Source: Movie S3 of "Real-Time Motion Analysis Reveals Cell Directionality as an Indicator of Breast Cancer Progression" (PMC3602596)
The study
The authors film sheets of human breast epithelial cell lines from the MCF10A series, which represent different stages of breast cancer progression, and use time-lapse imaging with particle image velocimetry to measure how cells move in an unconstrained 2D migration assay.

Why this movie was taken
It is one of a set showing each line (M1 to M4) under control conditions. This one, labelled M3, shows MCF10CA1h cells, a tumorigenic line derived from Ras-transformed MCF10A cells. Cells were plated in a culture insert on collagen IV-coated glass, the insert was removed to expose open space, and after serum starvation they were kept in medium with 0.1% horse serum, without added EGF or LPA. Single phase-contrast panel, 10x objective, no fluorescent marker. At the start the cell sheet is on the right and the cell-free space on the left. One image every 2 min for 12 h (360 frames); no clock is printed. Scale bar 100 µm.

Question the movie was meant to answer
How do M3 cells at the edge and deeper in the sheet behave over time when open space is available, in the absence of added growth factor?

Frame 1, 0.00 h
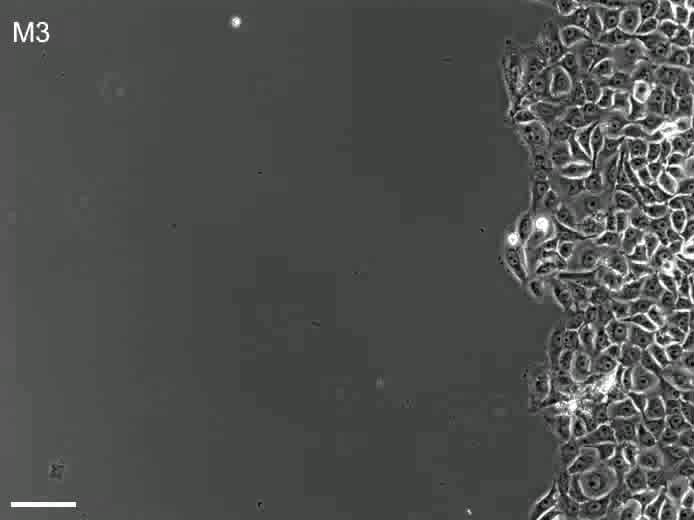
The system is a sheet of MCF10CA1h cells, tumorigenic breast epithelial cells of a Ras-transformed lineage, attached to collagen IV, a basement-membrane collagen that they grip through integrins. In related epithelia, cells facing open space extend Rac- and Arp2/3-driven lamellipodia and pull on the matrix, while cadherin junctions pass that pull to the rows behind, and EGF usually strengthens the response. Here no EGF or LPA is added, so the movie asks how far free space, 0.1% serum and the line's own signalling can move the edge, and whether deeper cells join in. That signalling includes not only Ras but also an activating PIK3CA mutation (H1047R) known in MCF10CA1h (PMC2821407).

At this moment the sheet is still cohesive and no cells have spread into the gap. Cells deeper in are small, polygonal and tightly apposed, with bright phase borders that suggest crowding, whereas many edge cells are flatter and lower in contrast, some with thin margins, so they have probably begun to spread where neighbours are missing. The front is already uneven, with shallow lobes and bays, probably left by uneven seeding or by movement before filming; one frame cannot tell which. A few round, very bright cells on and near the edge could be mitotic, dying or loosely attached. Very large, spread cells among small ones show that the population is heterogeneous.

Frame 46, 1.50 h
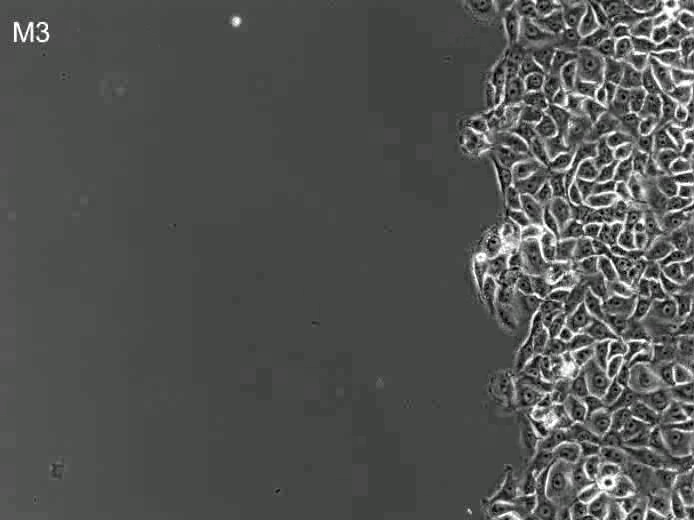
The sheet advances as a connected mass, and the movement is not confined to edge cells. The front gains roughly 40-60 µm in 1.5 h, slowly at first and mostly after about 0.75 h, while debris on the glass stays put. A large, spread cell behind the central lobe moves toward the gap from the start and covers more distance than the lobe's edge, so followers are catching up. Pure towing by leaders would not predict this; followers probably crawl too, perhaps with cryptic lamellipodia or pressure from crowding, which phase contrast cannot separate. Ras signalling may supply drive that EGF would normally provide, though this movie cannot test that.

Lobes remain joined to the sheet, and a small cell cluster now protrudes from the upper edge. Deeper in, a cell that rounded up became a bright pair by 0.74 h, probably a division. The two bright bodies at the central lobe do not divide: one becomes granular and the other shrinks, suggesting dying cells or remnants carried along.

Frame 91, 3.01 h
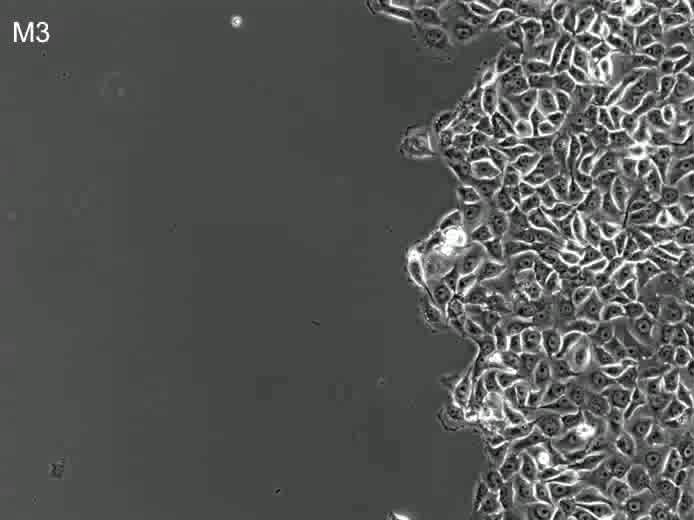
The sheet now migrates faster and still collectively: most of the front advances some 60-85 µm in 1.5 h, at a fairly steady rate, without added EGF or LPA. The deeper cells keep pace. A large oval cell several rows behind the lower front moves toward the gap by at least as much as the nearby edge, and no tears open between them. This strengthens the case for active crawling throughout the sheet, although pull passed through cell junctions could contribute. Cells in the lower rear look broader with fainter phase borders, so crowding is probably easing as they spread.

The edge is becoming more uneven. The uppermost strand leads, gaining nearly 150 µm, and the cell at the tip of the upper cluster fans out a broad lamella while barely touching the sheet. At the lower edge, the cell at the tip of a lobe contracts, brightens and separates by about 2.1 h, then keeps moving ahead, suggesting that adhesion can yield locally. Rounded bodies accumulate on the central lobe; division, death or loose attachment remain possible.

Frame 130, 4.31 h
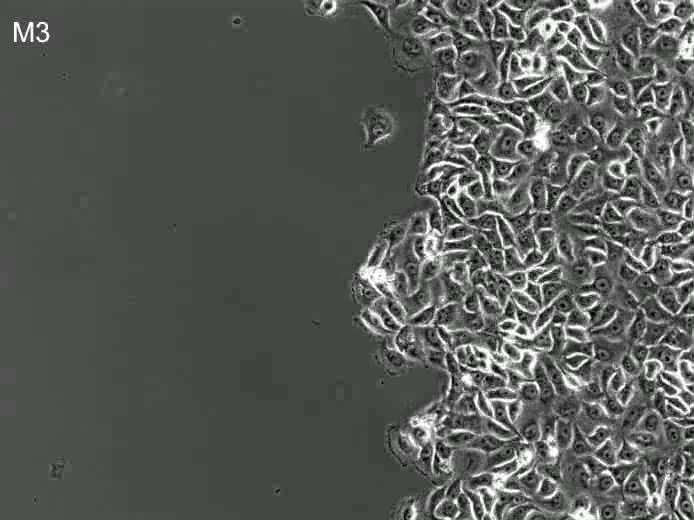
The sheet keeps migrating collectively, but its front is no longer uniform. The central and lower lobes advance steadily by about three cell widths, while the smooth-edged bay between them gains only about half as much. Its stretched border could carry a contractile actin cable, though phase contrast cannot show this. Higher up, cells fill the bays on both sides of the former upper cluster, straightening the edge.

The fan-shaped cell leading that cluster lengthens, then breaks free around 3.5 h. It contracts and re-spreads but moves on only slowly, so its junction probably failed under tension. The sheet there nearly stalls after the break, yet neighbouring regions continue, so this leader was not needed to tow the wider front.

Behind the central lobe, cells lengthen roughly along the direction of travel around 3.7-3.9 h, suggesting active crawling or stretching. By 4.31 h, compact, bright-edged cells bunch behind the slow bay, perhaps because followers arrive faster than the edge yields, so crowding is not easing everywhere. Well behind the upper edge, a rounded cell becomes two cells lying side by side at about 4.1-4.3 h, most likely a division.

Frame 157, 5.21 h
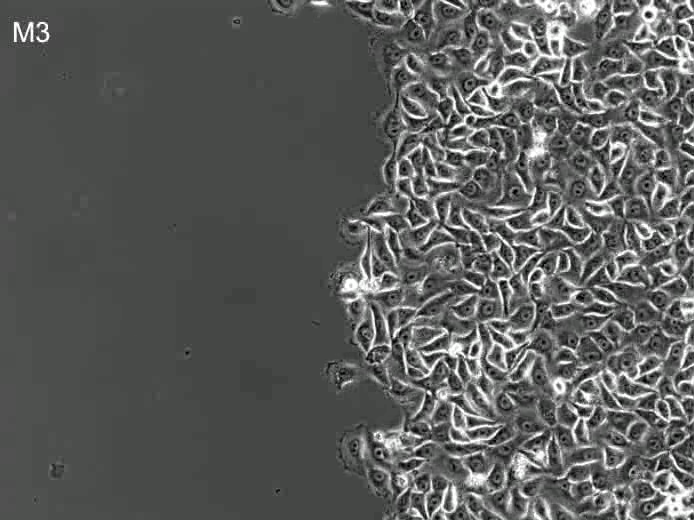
The sheet keeps migrating collectively, and its cells show that separation can be reversed. The fan-shaped cell that broke away above the central lobe elongates around 4.6 h, turns slightly back toward the sheet, makes contact by about 5.08 h and is incorporated into the margin. Mostly the sheet catches up with it, so it can evidently still form cell-cell contacts, probably through cadherins. That stretch of front resumes after about 4.6 h and gains nearly two cell widths, making its earlier stall temporary.

The central lobe gains only about one cell width, so the upper edge straightens, while a cell with a broad lamella leads the faster lower lobe. The bay between them remains concave, but its tip now advances some 50-60 µm, more than the central lobe, so whatever held its border back no longer makes it lag. Cells bunched behind it elongate and spread, suggesting that local crowding is easing. At the bay's upper lip, another cell pulls ahead by 5.08 h, barely attached if at all.

Farther back, one rounded cell divides at about 4.87 h into a bright pair, while its neighbour stays round and drifts with the sheet.

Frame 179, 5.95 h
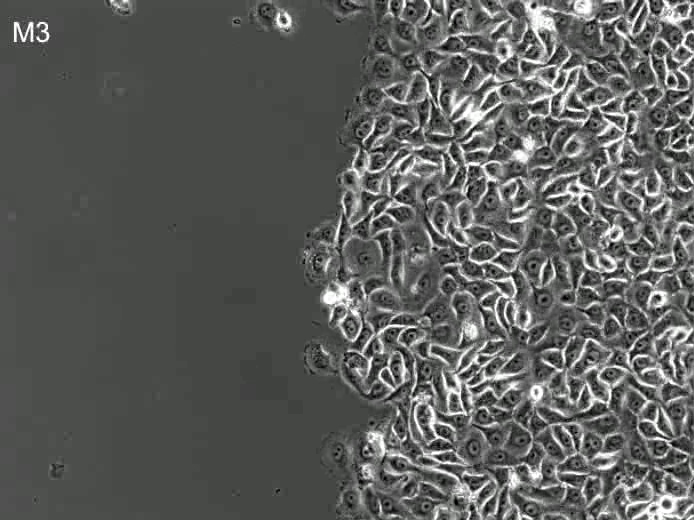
The sheet continues to advance cohesively, and some cells near the front cover more substrate by flattening as well as moving. Just behind the central lobe, cells that were hemmed in by narrow neighbours open into broad, low-contrast polygons, mostly between 5.35 and 5.58 h. This is too fast for growth, so they probably spread as crowding eased, stretched between the advancing edge and slower rows, or emerged from beneath neighbours. No gap opens beside them, so junctions hold. By 5.95 h narrow cells lie between them, showing local rearrangement.

The upper margin gains about two cell widths, largely erasing its step from the central lobe. The two rounded bodies deeper in drift less, which fits a stretching sheet, if they report their neighbours' motion. The bay's tip moves forward about 40 µm, at least as far as the lobes on either side, so the bay is carried along with the front rather than left behind. The cell at its upper lip elongates, contracts, and travels ahead barely touching the sheet. At the top, a separate elongated cell rounds up by 5.95 h, possibly retracting or entering mitosis.

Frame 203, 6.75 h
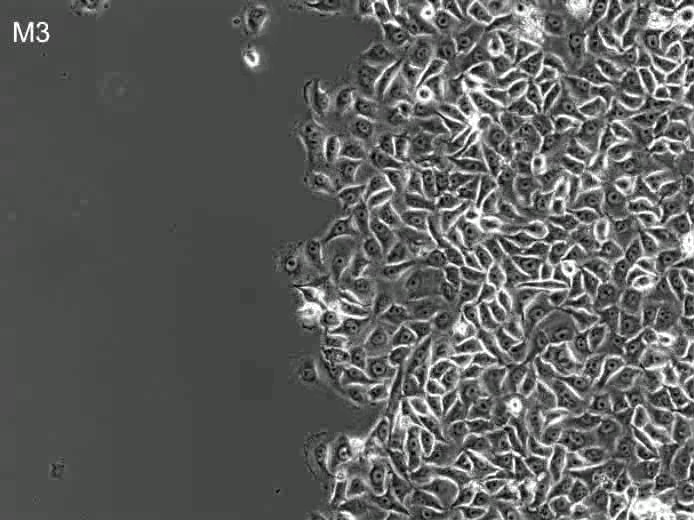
The sheet keeps advancing collectively, but the sector driving the front has changed. Above the central lobe, cells fan out thin margins and push forward about two cell widths, mostly before 6.5 h, forming a new broad lobe while the topmost edge lags. Leadership therefore seems to be local and temporary. A cell several rows behind this lobe rounds up by 6.35 h, probably entering mitosis, and drifts forward at nearly the edge's pace, so the tissue around it is moving too.

One broad, flattened cell behind the central lobe narrows as neighbours crowd in, while the other stays spread. Cell area thus appears to follow local crowding and tension reversibly. Behind the bay, cells line up as long, thin files, suggesting stretch or streaming between the adjoining lobes.

The sheet catches up with the nearly detached cell at the bay's upper lip. Near the top, a rounded cell separates from its flat neighbour and travels forward without visibly dividing, so mitosis or weak adhesion remains possible.

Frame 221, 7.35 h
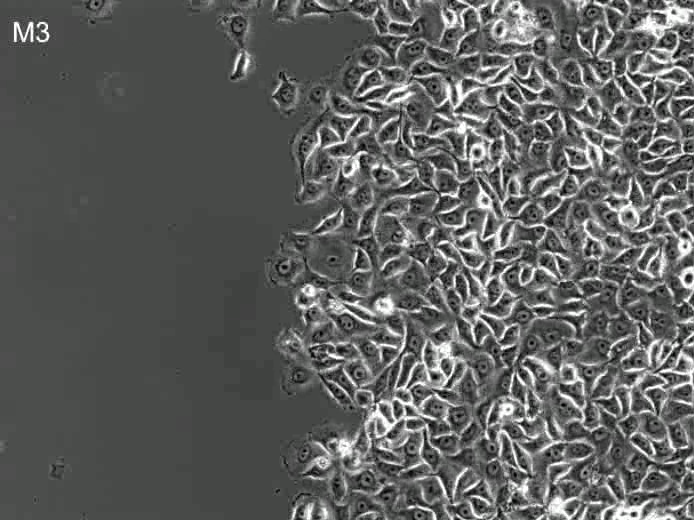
The sheet keeps advancing cohesively, but its marginal cells keep exchanging roles. The leading cell of the new upper lobe pulls free by about 7.05 h, so its junctions yielded. Behind it, a marginal cell stretches along the edge, perhaps under tension, and this lobe advances little. The lower lobe gains about one cell width and the topmost strand more. Several rows behind the upper lobe, the cell that had been round for nearly an hour elongates at about 7.25-7.35 h, a duration that fits mitosis, though two daughters are not resolved.

The long cells behind the bay shorten and crowd into a compact group around its tip after about 6.95 h, so that alignment was temporary. Behind the central lobe, the cell that had narrowed spreads wide again by 7.25 h, while the formerly broad one becomes hemmed in, supporting reversible control of cell area by neighbours.

The detached rounded cell near the top becomes a long spindle, then contracts without dividing, which argues against mitosis. At the central margin, one bright body flattens into a granular cell, so it was probably alive rather than a remnant. Another cell rounds up behind it around 7.15 h, entering either mitosis or death.

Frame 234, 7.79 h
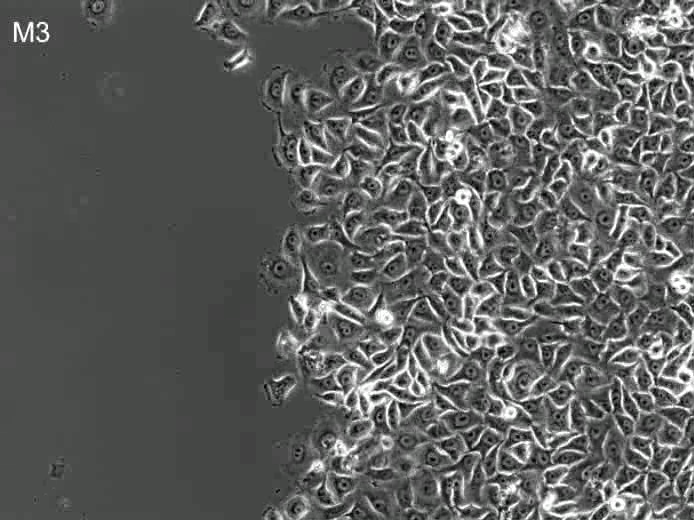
The sheet continues to advance cohesively, mainly by closing its bay, and attachment at its margin proves to be renewed as well as lost. The narrow cleft at the bay's tip shuts by about 7.6 h and the tip moves forward at least a cell width, while the central margin gains little, so the front begins to straighten there. The upper lobe's separated leader fans out and is rejoined by neighbours from about 7.55 h. Nearby, the cell stretched along the edge shortens as this lobe resumes its advance, so its tension was probably relieved. Conversely, a cell at the bay's upper lip contracts to an angular shape and separates around 7.72 h. Its junctions probably yielded as it contracted.

The lowest edge gains one to two cell widths. Cells crowded behind the bay elongate into files again, so packing there fluctuates rather than simply relaxing.

Behind the upper lobe, a rounded cell becomes a cluster of bright bodies around 7.55-7.65 h, either dividing beside older debris or blebbing and dying. It and another rounded cell drift forward about as far as the edge, consistent with movement extending several rows back. The rounded cell behind the central lobe neither divides nor keeps pace. The isolated cell near the top elongates, rounds and partly re-spreads with little net movement, so shape cycling alone does not produce efficient migration.

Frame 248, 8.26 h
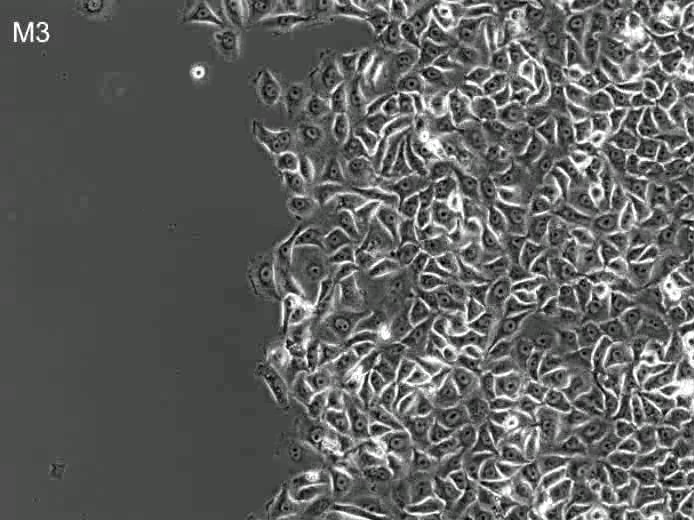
The sheet advances mainly by filling in its slow sector. The bay's margin moves forward more than one cell width, steadily through the interval, while the lowest edge hardly gains, so the front straightens further. The crowded cells behind the bay spread into the space, suggesting that the delay was reversible; any contractile restraint at its border may have eased, though followers' crawling could also explain this. The cell that separated at the upper lip elongates along the margin as the sheet catches up.

A second broad cell opens behind the persistently spread one, mostly after 8.09 h, without a tear, so cell area still adjusts locally.

Behind the upper lobe, one cell rounds up and becomes two parallel narrow cells by 8.26 h, probably a division. Deeper in, long cells converge on the shrinking bright cluster, which favours death and perhaps extrusion over mitosis. The isolated cell near the top rounds by 8.09 h yet still travels forward, perhaps by weakly adhesive crawling or drift.

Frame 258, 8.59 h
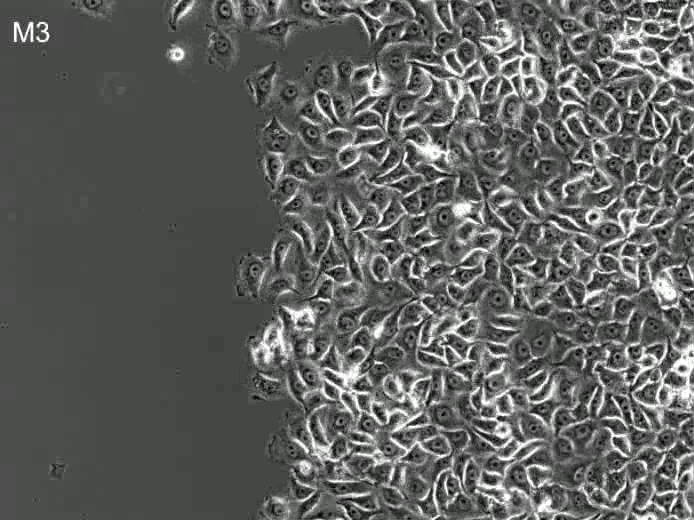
The sheet keeps advancing cohesively, but modestly and unevenly, as cells near the central margin change shape faster than the edge moves. The broad cell behind the central lobe stays spread until about 8.5 h, then narrows as neighbours close in. The broad area behind it has also shrunk, so that opening was temporary. The flat cell at the margin beside them pushes forward by about one cell width, so spreading at the edge coincides with repacking behind it.

Just below, rounded marginal cells brighten and cluster. The neighbour lying along the margin shortens and broadens from about 8.4 h into an angular, nearly detached cell, so attachment there is yielding again.

Motion deeper in is not simply toward the gap: a round cell many rows back moves about one cell width parallel to the edge, probably carried by local swirling. Behind the upper lobe, a cell that was already rounded in the previous interval lengthens, then collapses by about 8.5 h into a compact, very bright body, which favours death over mitosis. The isolated round cell near the top travels about two cell widths while remaining round, so weakly adhesive movement or drift remains likely.

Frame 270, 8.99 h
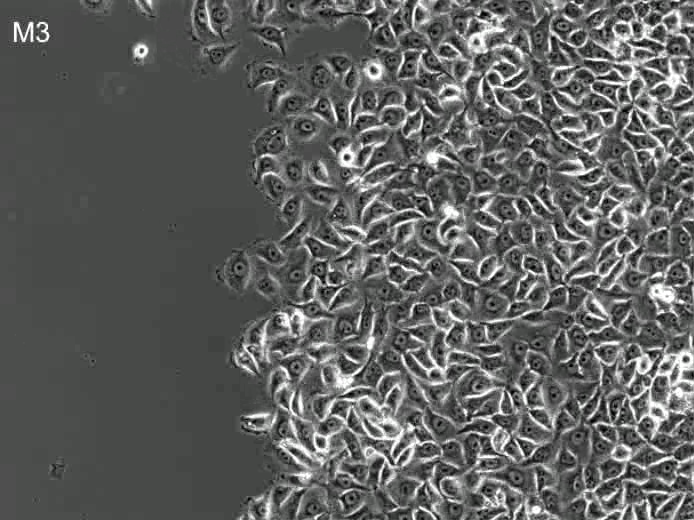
The sheet keeps advancing cohesively as contracted cells on its margin spread again. The bright cluster on the central margin loosens from about 8.66 h into elongated, curved cells lying along the edge, which moves forward roughly one cell width. At least some of these cells were therefore probably alive and transiently contracted, although dying cells among them are not excluded. Just below, the angular, nearly detached cell becomes a spindle pointing into the gap by 8.72 h. It then shifts along the margin more than forward, so elongation alone does not give it a lead.

The flat marginal cell just above the cluster fans out and advances about one cell width with neighbours attached, as does the lowest edge, while the upper lobe hardly gains. Behind the central margin, tightly packed cells open into broader polygons without a tear, again showing that crowding eases locally.

Two cells behind the upper front are round by 8.66 h and stay round without dividing, consistent with mitosis, though death remains possible. The dying-looking cluster deeper in shrinks to a small bright remnant, favouring death and clearance. The isolated round cell still travels outward.

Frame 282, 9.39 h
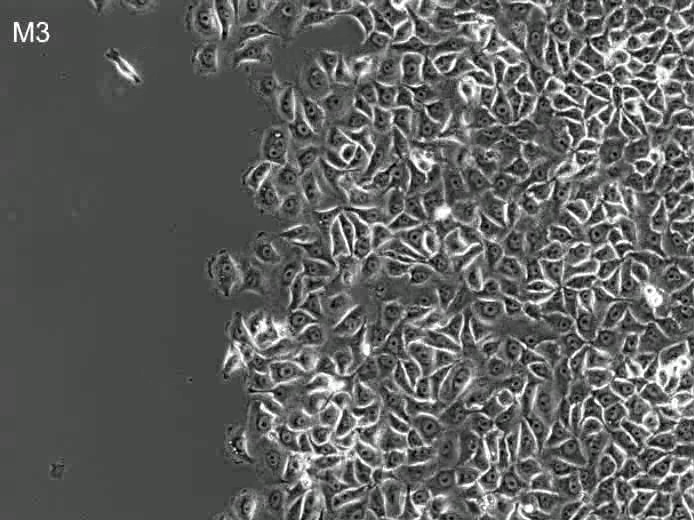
The sheet still creeps forward cohesively, gaining about half to one cell width, mostly at its lowest edge and at the flat leading cell above the central cluster, while its cells keep reshaping. Behind the upper front, one of the two rounded cells becomes a pair of narrow cells by 9.06 h, almost certainly completing division. The other turns two-lobed at about 9.1 h and then lies among curved cells, so it has probably divided too.

The cluster on the central margin contracts again after about 9.13 h into bright, irregular bodies, by repeated contraction or blebbing death. Just below, the spindle spreads by about 9.19 h into a low, granular fan at the margin.

Several rows behind the front, cells stretch into thin files along the direction of travel, then shorten by 9.39 h, while nearby cells align parallel to the edge, so local tension or streaming changes quickly. The isolated cell elongates from about 9.19 h and so remains alive.

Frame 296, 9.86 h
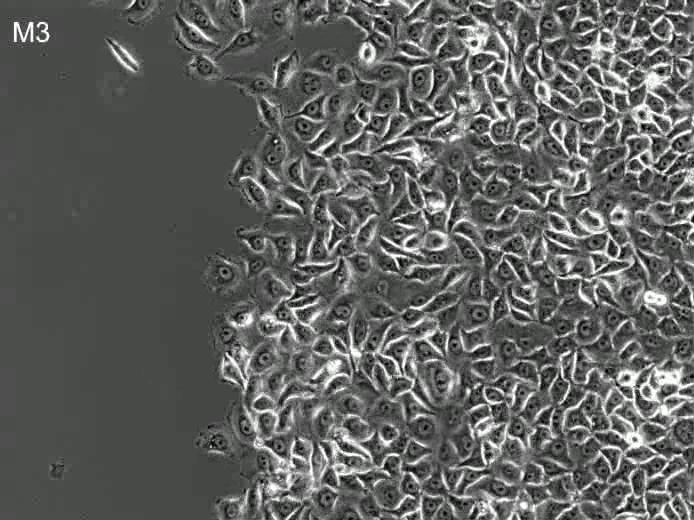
The sheet still creeps forward cohesively, while adhesion at its margin loosens in one place and reaches across open space in another. The granular marginal cell near the lowest edge pulls free by about 9.63 h, moves about one cell width ahead and fans out, with followers closing in behind it. Near the top, stretched cells reach across the mouth of the deep notch and connect its two sides by thin processes, probably held by retained cell-cell adhesion. A cell on the notch's inner margin rounds up by 9.79 h, perhaps entering mitosis.

The central cluster loosens into separate, partly flattened cells, so at least some are alive, though bright bodies remain. The flat leading cell above it spreads but gains almost no ground.

Deeper in, an oval cell moves about one cell width toward the gap, whereas the broad, flat cell behind the central lobe stays put as neighbours rearrange around it, perhaps because it adheres more extensively. The isolated cell again changes shape without travelling far.

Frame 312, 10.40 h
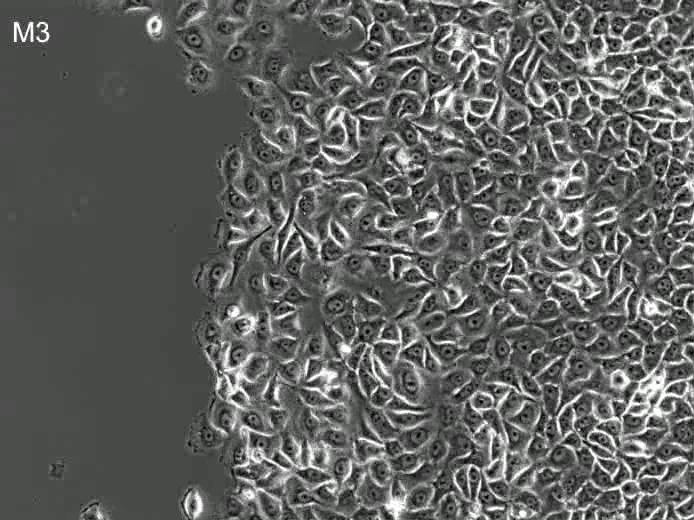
The sheet keeps advancing cohesively, and one deeper cell travels farther than the edge although its surroundings do not. A large oval cell many rows behind the central margin moves about 35 µm toward the gap, while most of the front gains about half to one cell width. Towing by the front alone would not readily produce this, so such a cell probably crawls for itself. It is an exception, though: rows more than 300 µm back average only about 20-25 µm/h, against about 45 µm/h just behind the edge, so the sheet is stretching toward the gap.

Near the top, the cells that reached across the notch spread and pack together, nearly closing its mouth. The round cell on its inner margin had lost its rounded form by 9.96 h, so brief contraction seems likelier than mitosis, though division is not excluded. The separated cell near the lowest edge is rejoined by followers.

Behind the central margin, a smooth area opens after about 10.13 h, either a very thin spread cell or a small gap. Below the upper lobe, a cell is drawn into a long spindle, probably under tension. The isolated cell rounds by 10.13 h and moves back toward the sheet, so its outward travel was not persistent.

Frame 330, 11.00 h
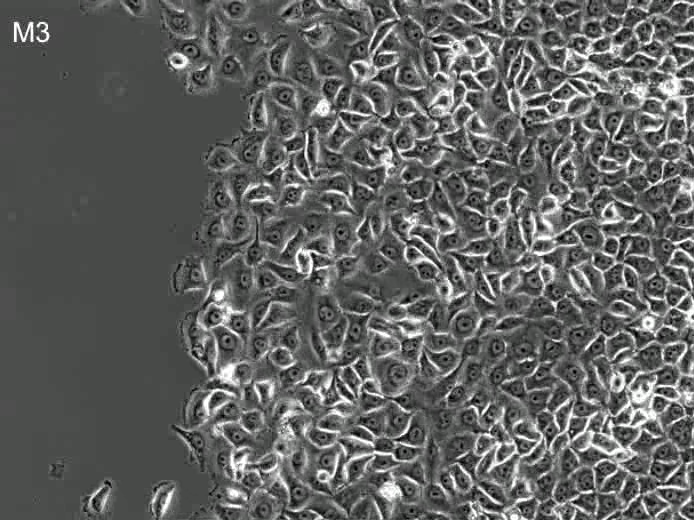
The sheet still advances cohesively, most of its front gaining about half to one cell width, but the deeper rows do not generally match it. The large oval cell behind the central margin broadens yet still moves nearly 30 µm, about as far as the edge beside it, whereas cells more than 300 µm back average less than 20 µm/h, roughly half the speed just behind the edge. Several rows nearer the gap, the smooth area persists without a sharp retracting border, favouring a very thin cell over a tear, though a small gap remains possible.

Near the top, cells fill most of the remaining notch space. The isolated cell reaches the sheet, briefly flattens around 10.8 h, then rounds again at its margin, so contact does not immediately bring stable spreading.

Below the upper lobe, the long spindle shortens as the leader fans forward, consistent with its tension being released. The lowest lobe's fan-shaped cell narrows into an angular, barely attached form, while a fully separate elongated cell beyond it travels about one cell width, showing that single cells can migrate without the sheet. Behind the upper margin, a cell rounds by 10.6 h and stays round, perhaps in mitosis or dying.

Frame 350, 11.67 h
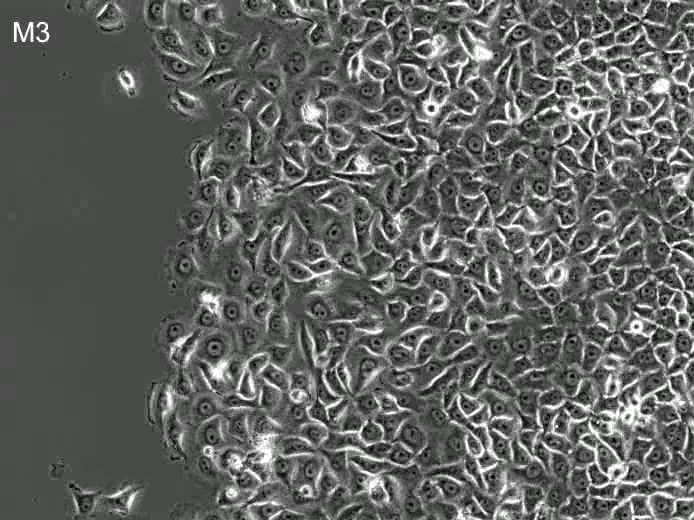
The sheet still migrates cohesively, gaining about half to one cell width at most of the front and more beside the central margin. The large oval cell behind that margin moves about 40 µm, nearly keeping pace with the nearby edge. Just behind that edge, a cell flattens into a broad polygon by 11.23 h and stays spread.

The smooth area shrinks as neighbours move in, and nuclei lie within or beside it, which favours thinly spread cells over a tear.

Contact with the sheet has different outcomes. The angular cell on the lowest lobe withdraws its forward process by 11.10 h and is absorbed into the margin. The rounded cell that had reached the upper edge separates again by 11.33 h and travels about two cell widths, so its junctions probably never matured. Below, two isolated cells approach and touch through thin processes by 11.67 h.

Two more cells deeper behind the upper front are round by 11.43 h, and both stay round for at least ten minutes beyond that, probably in mitosis.

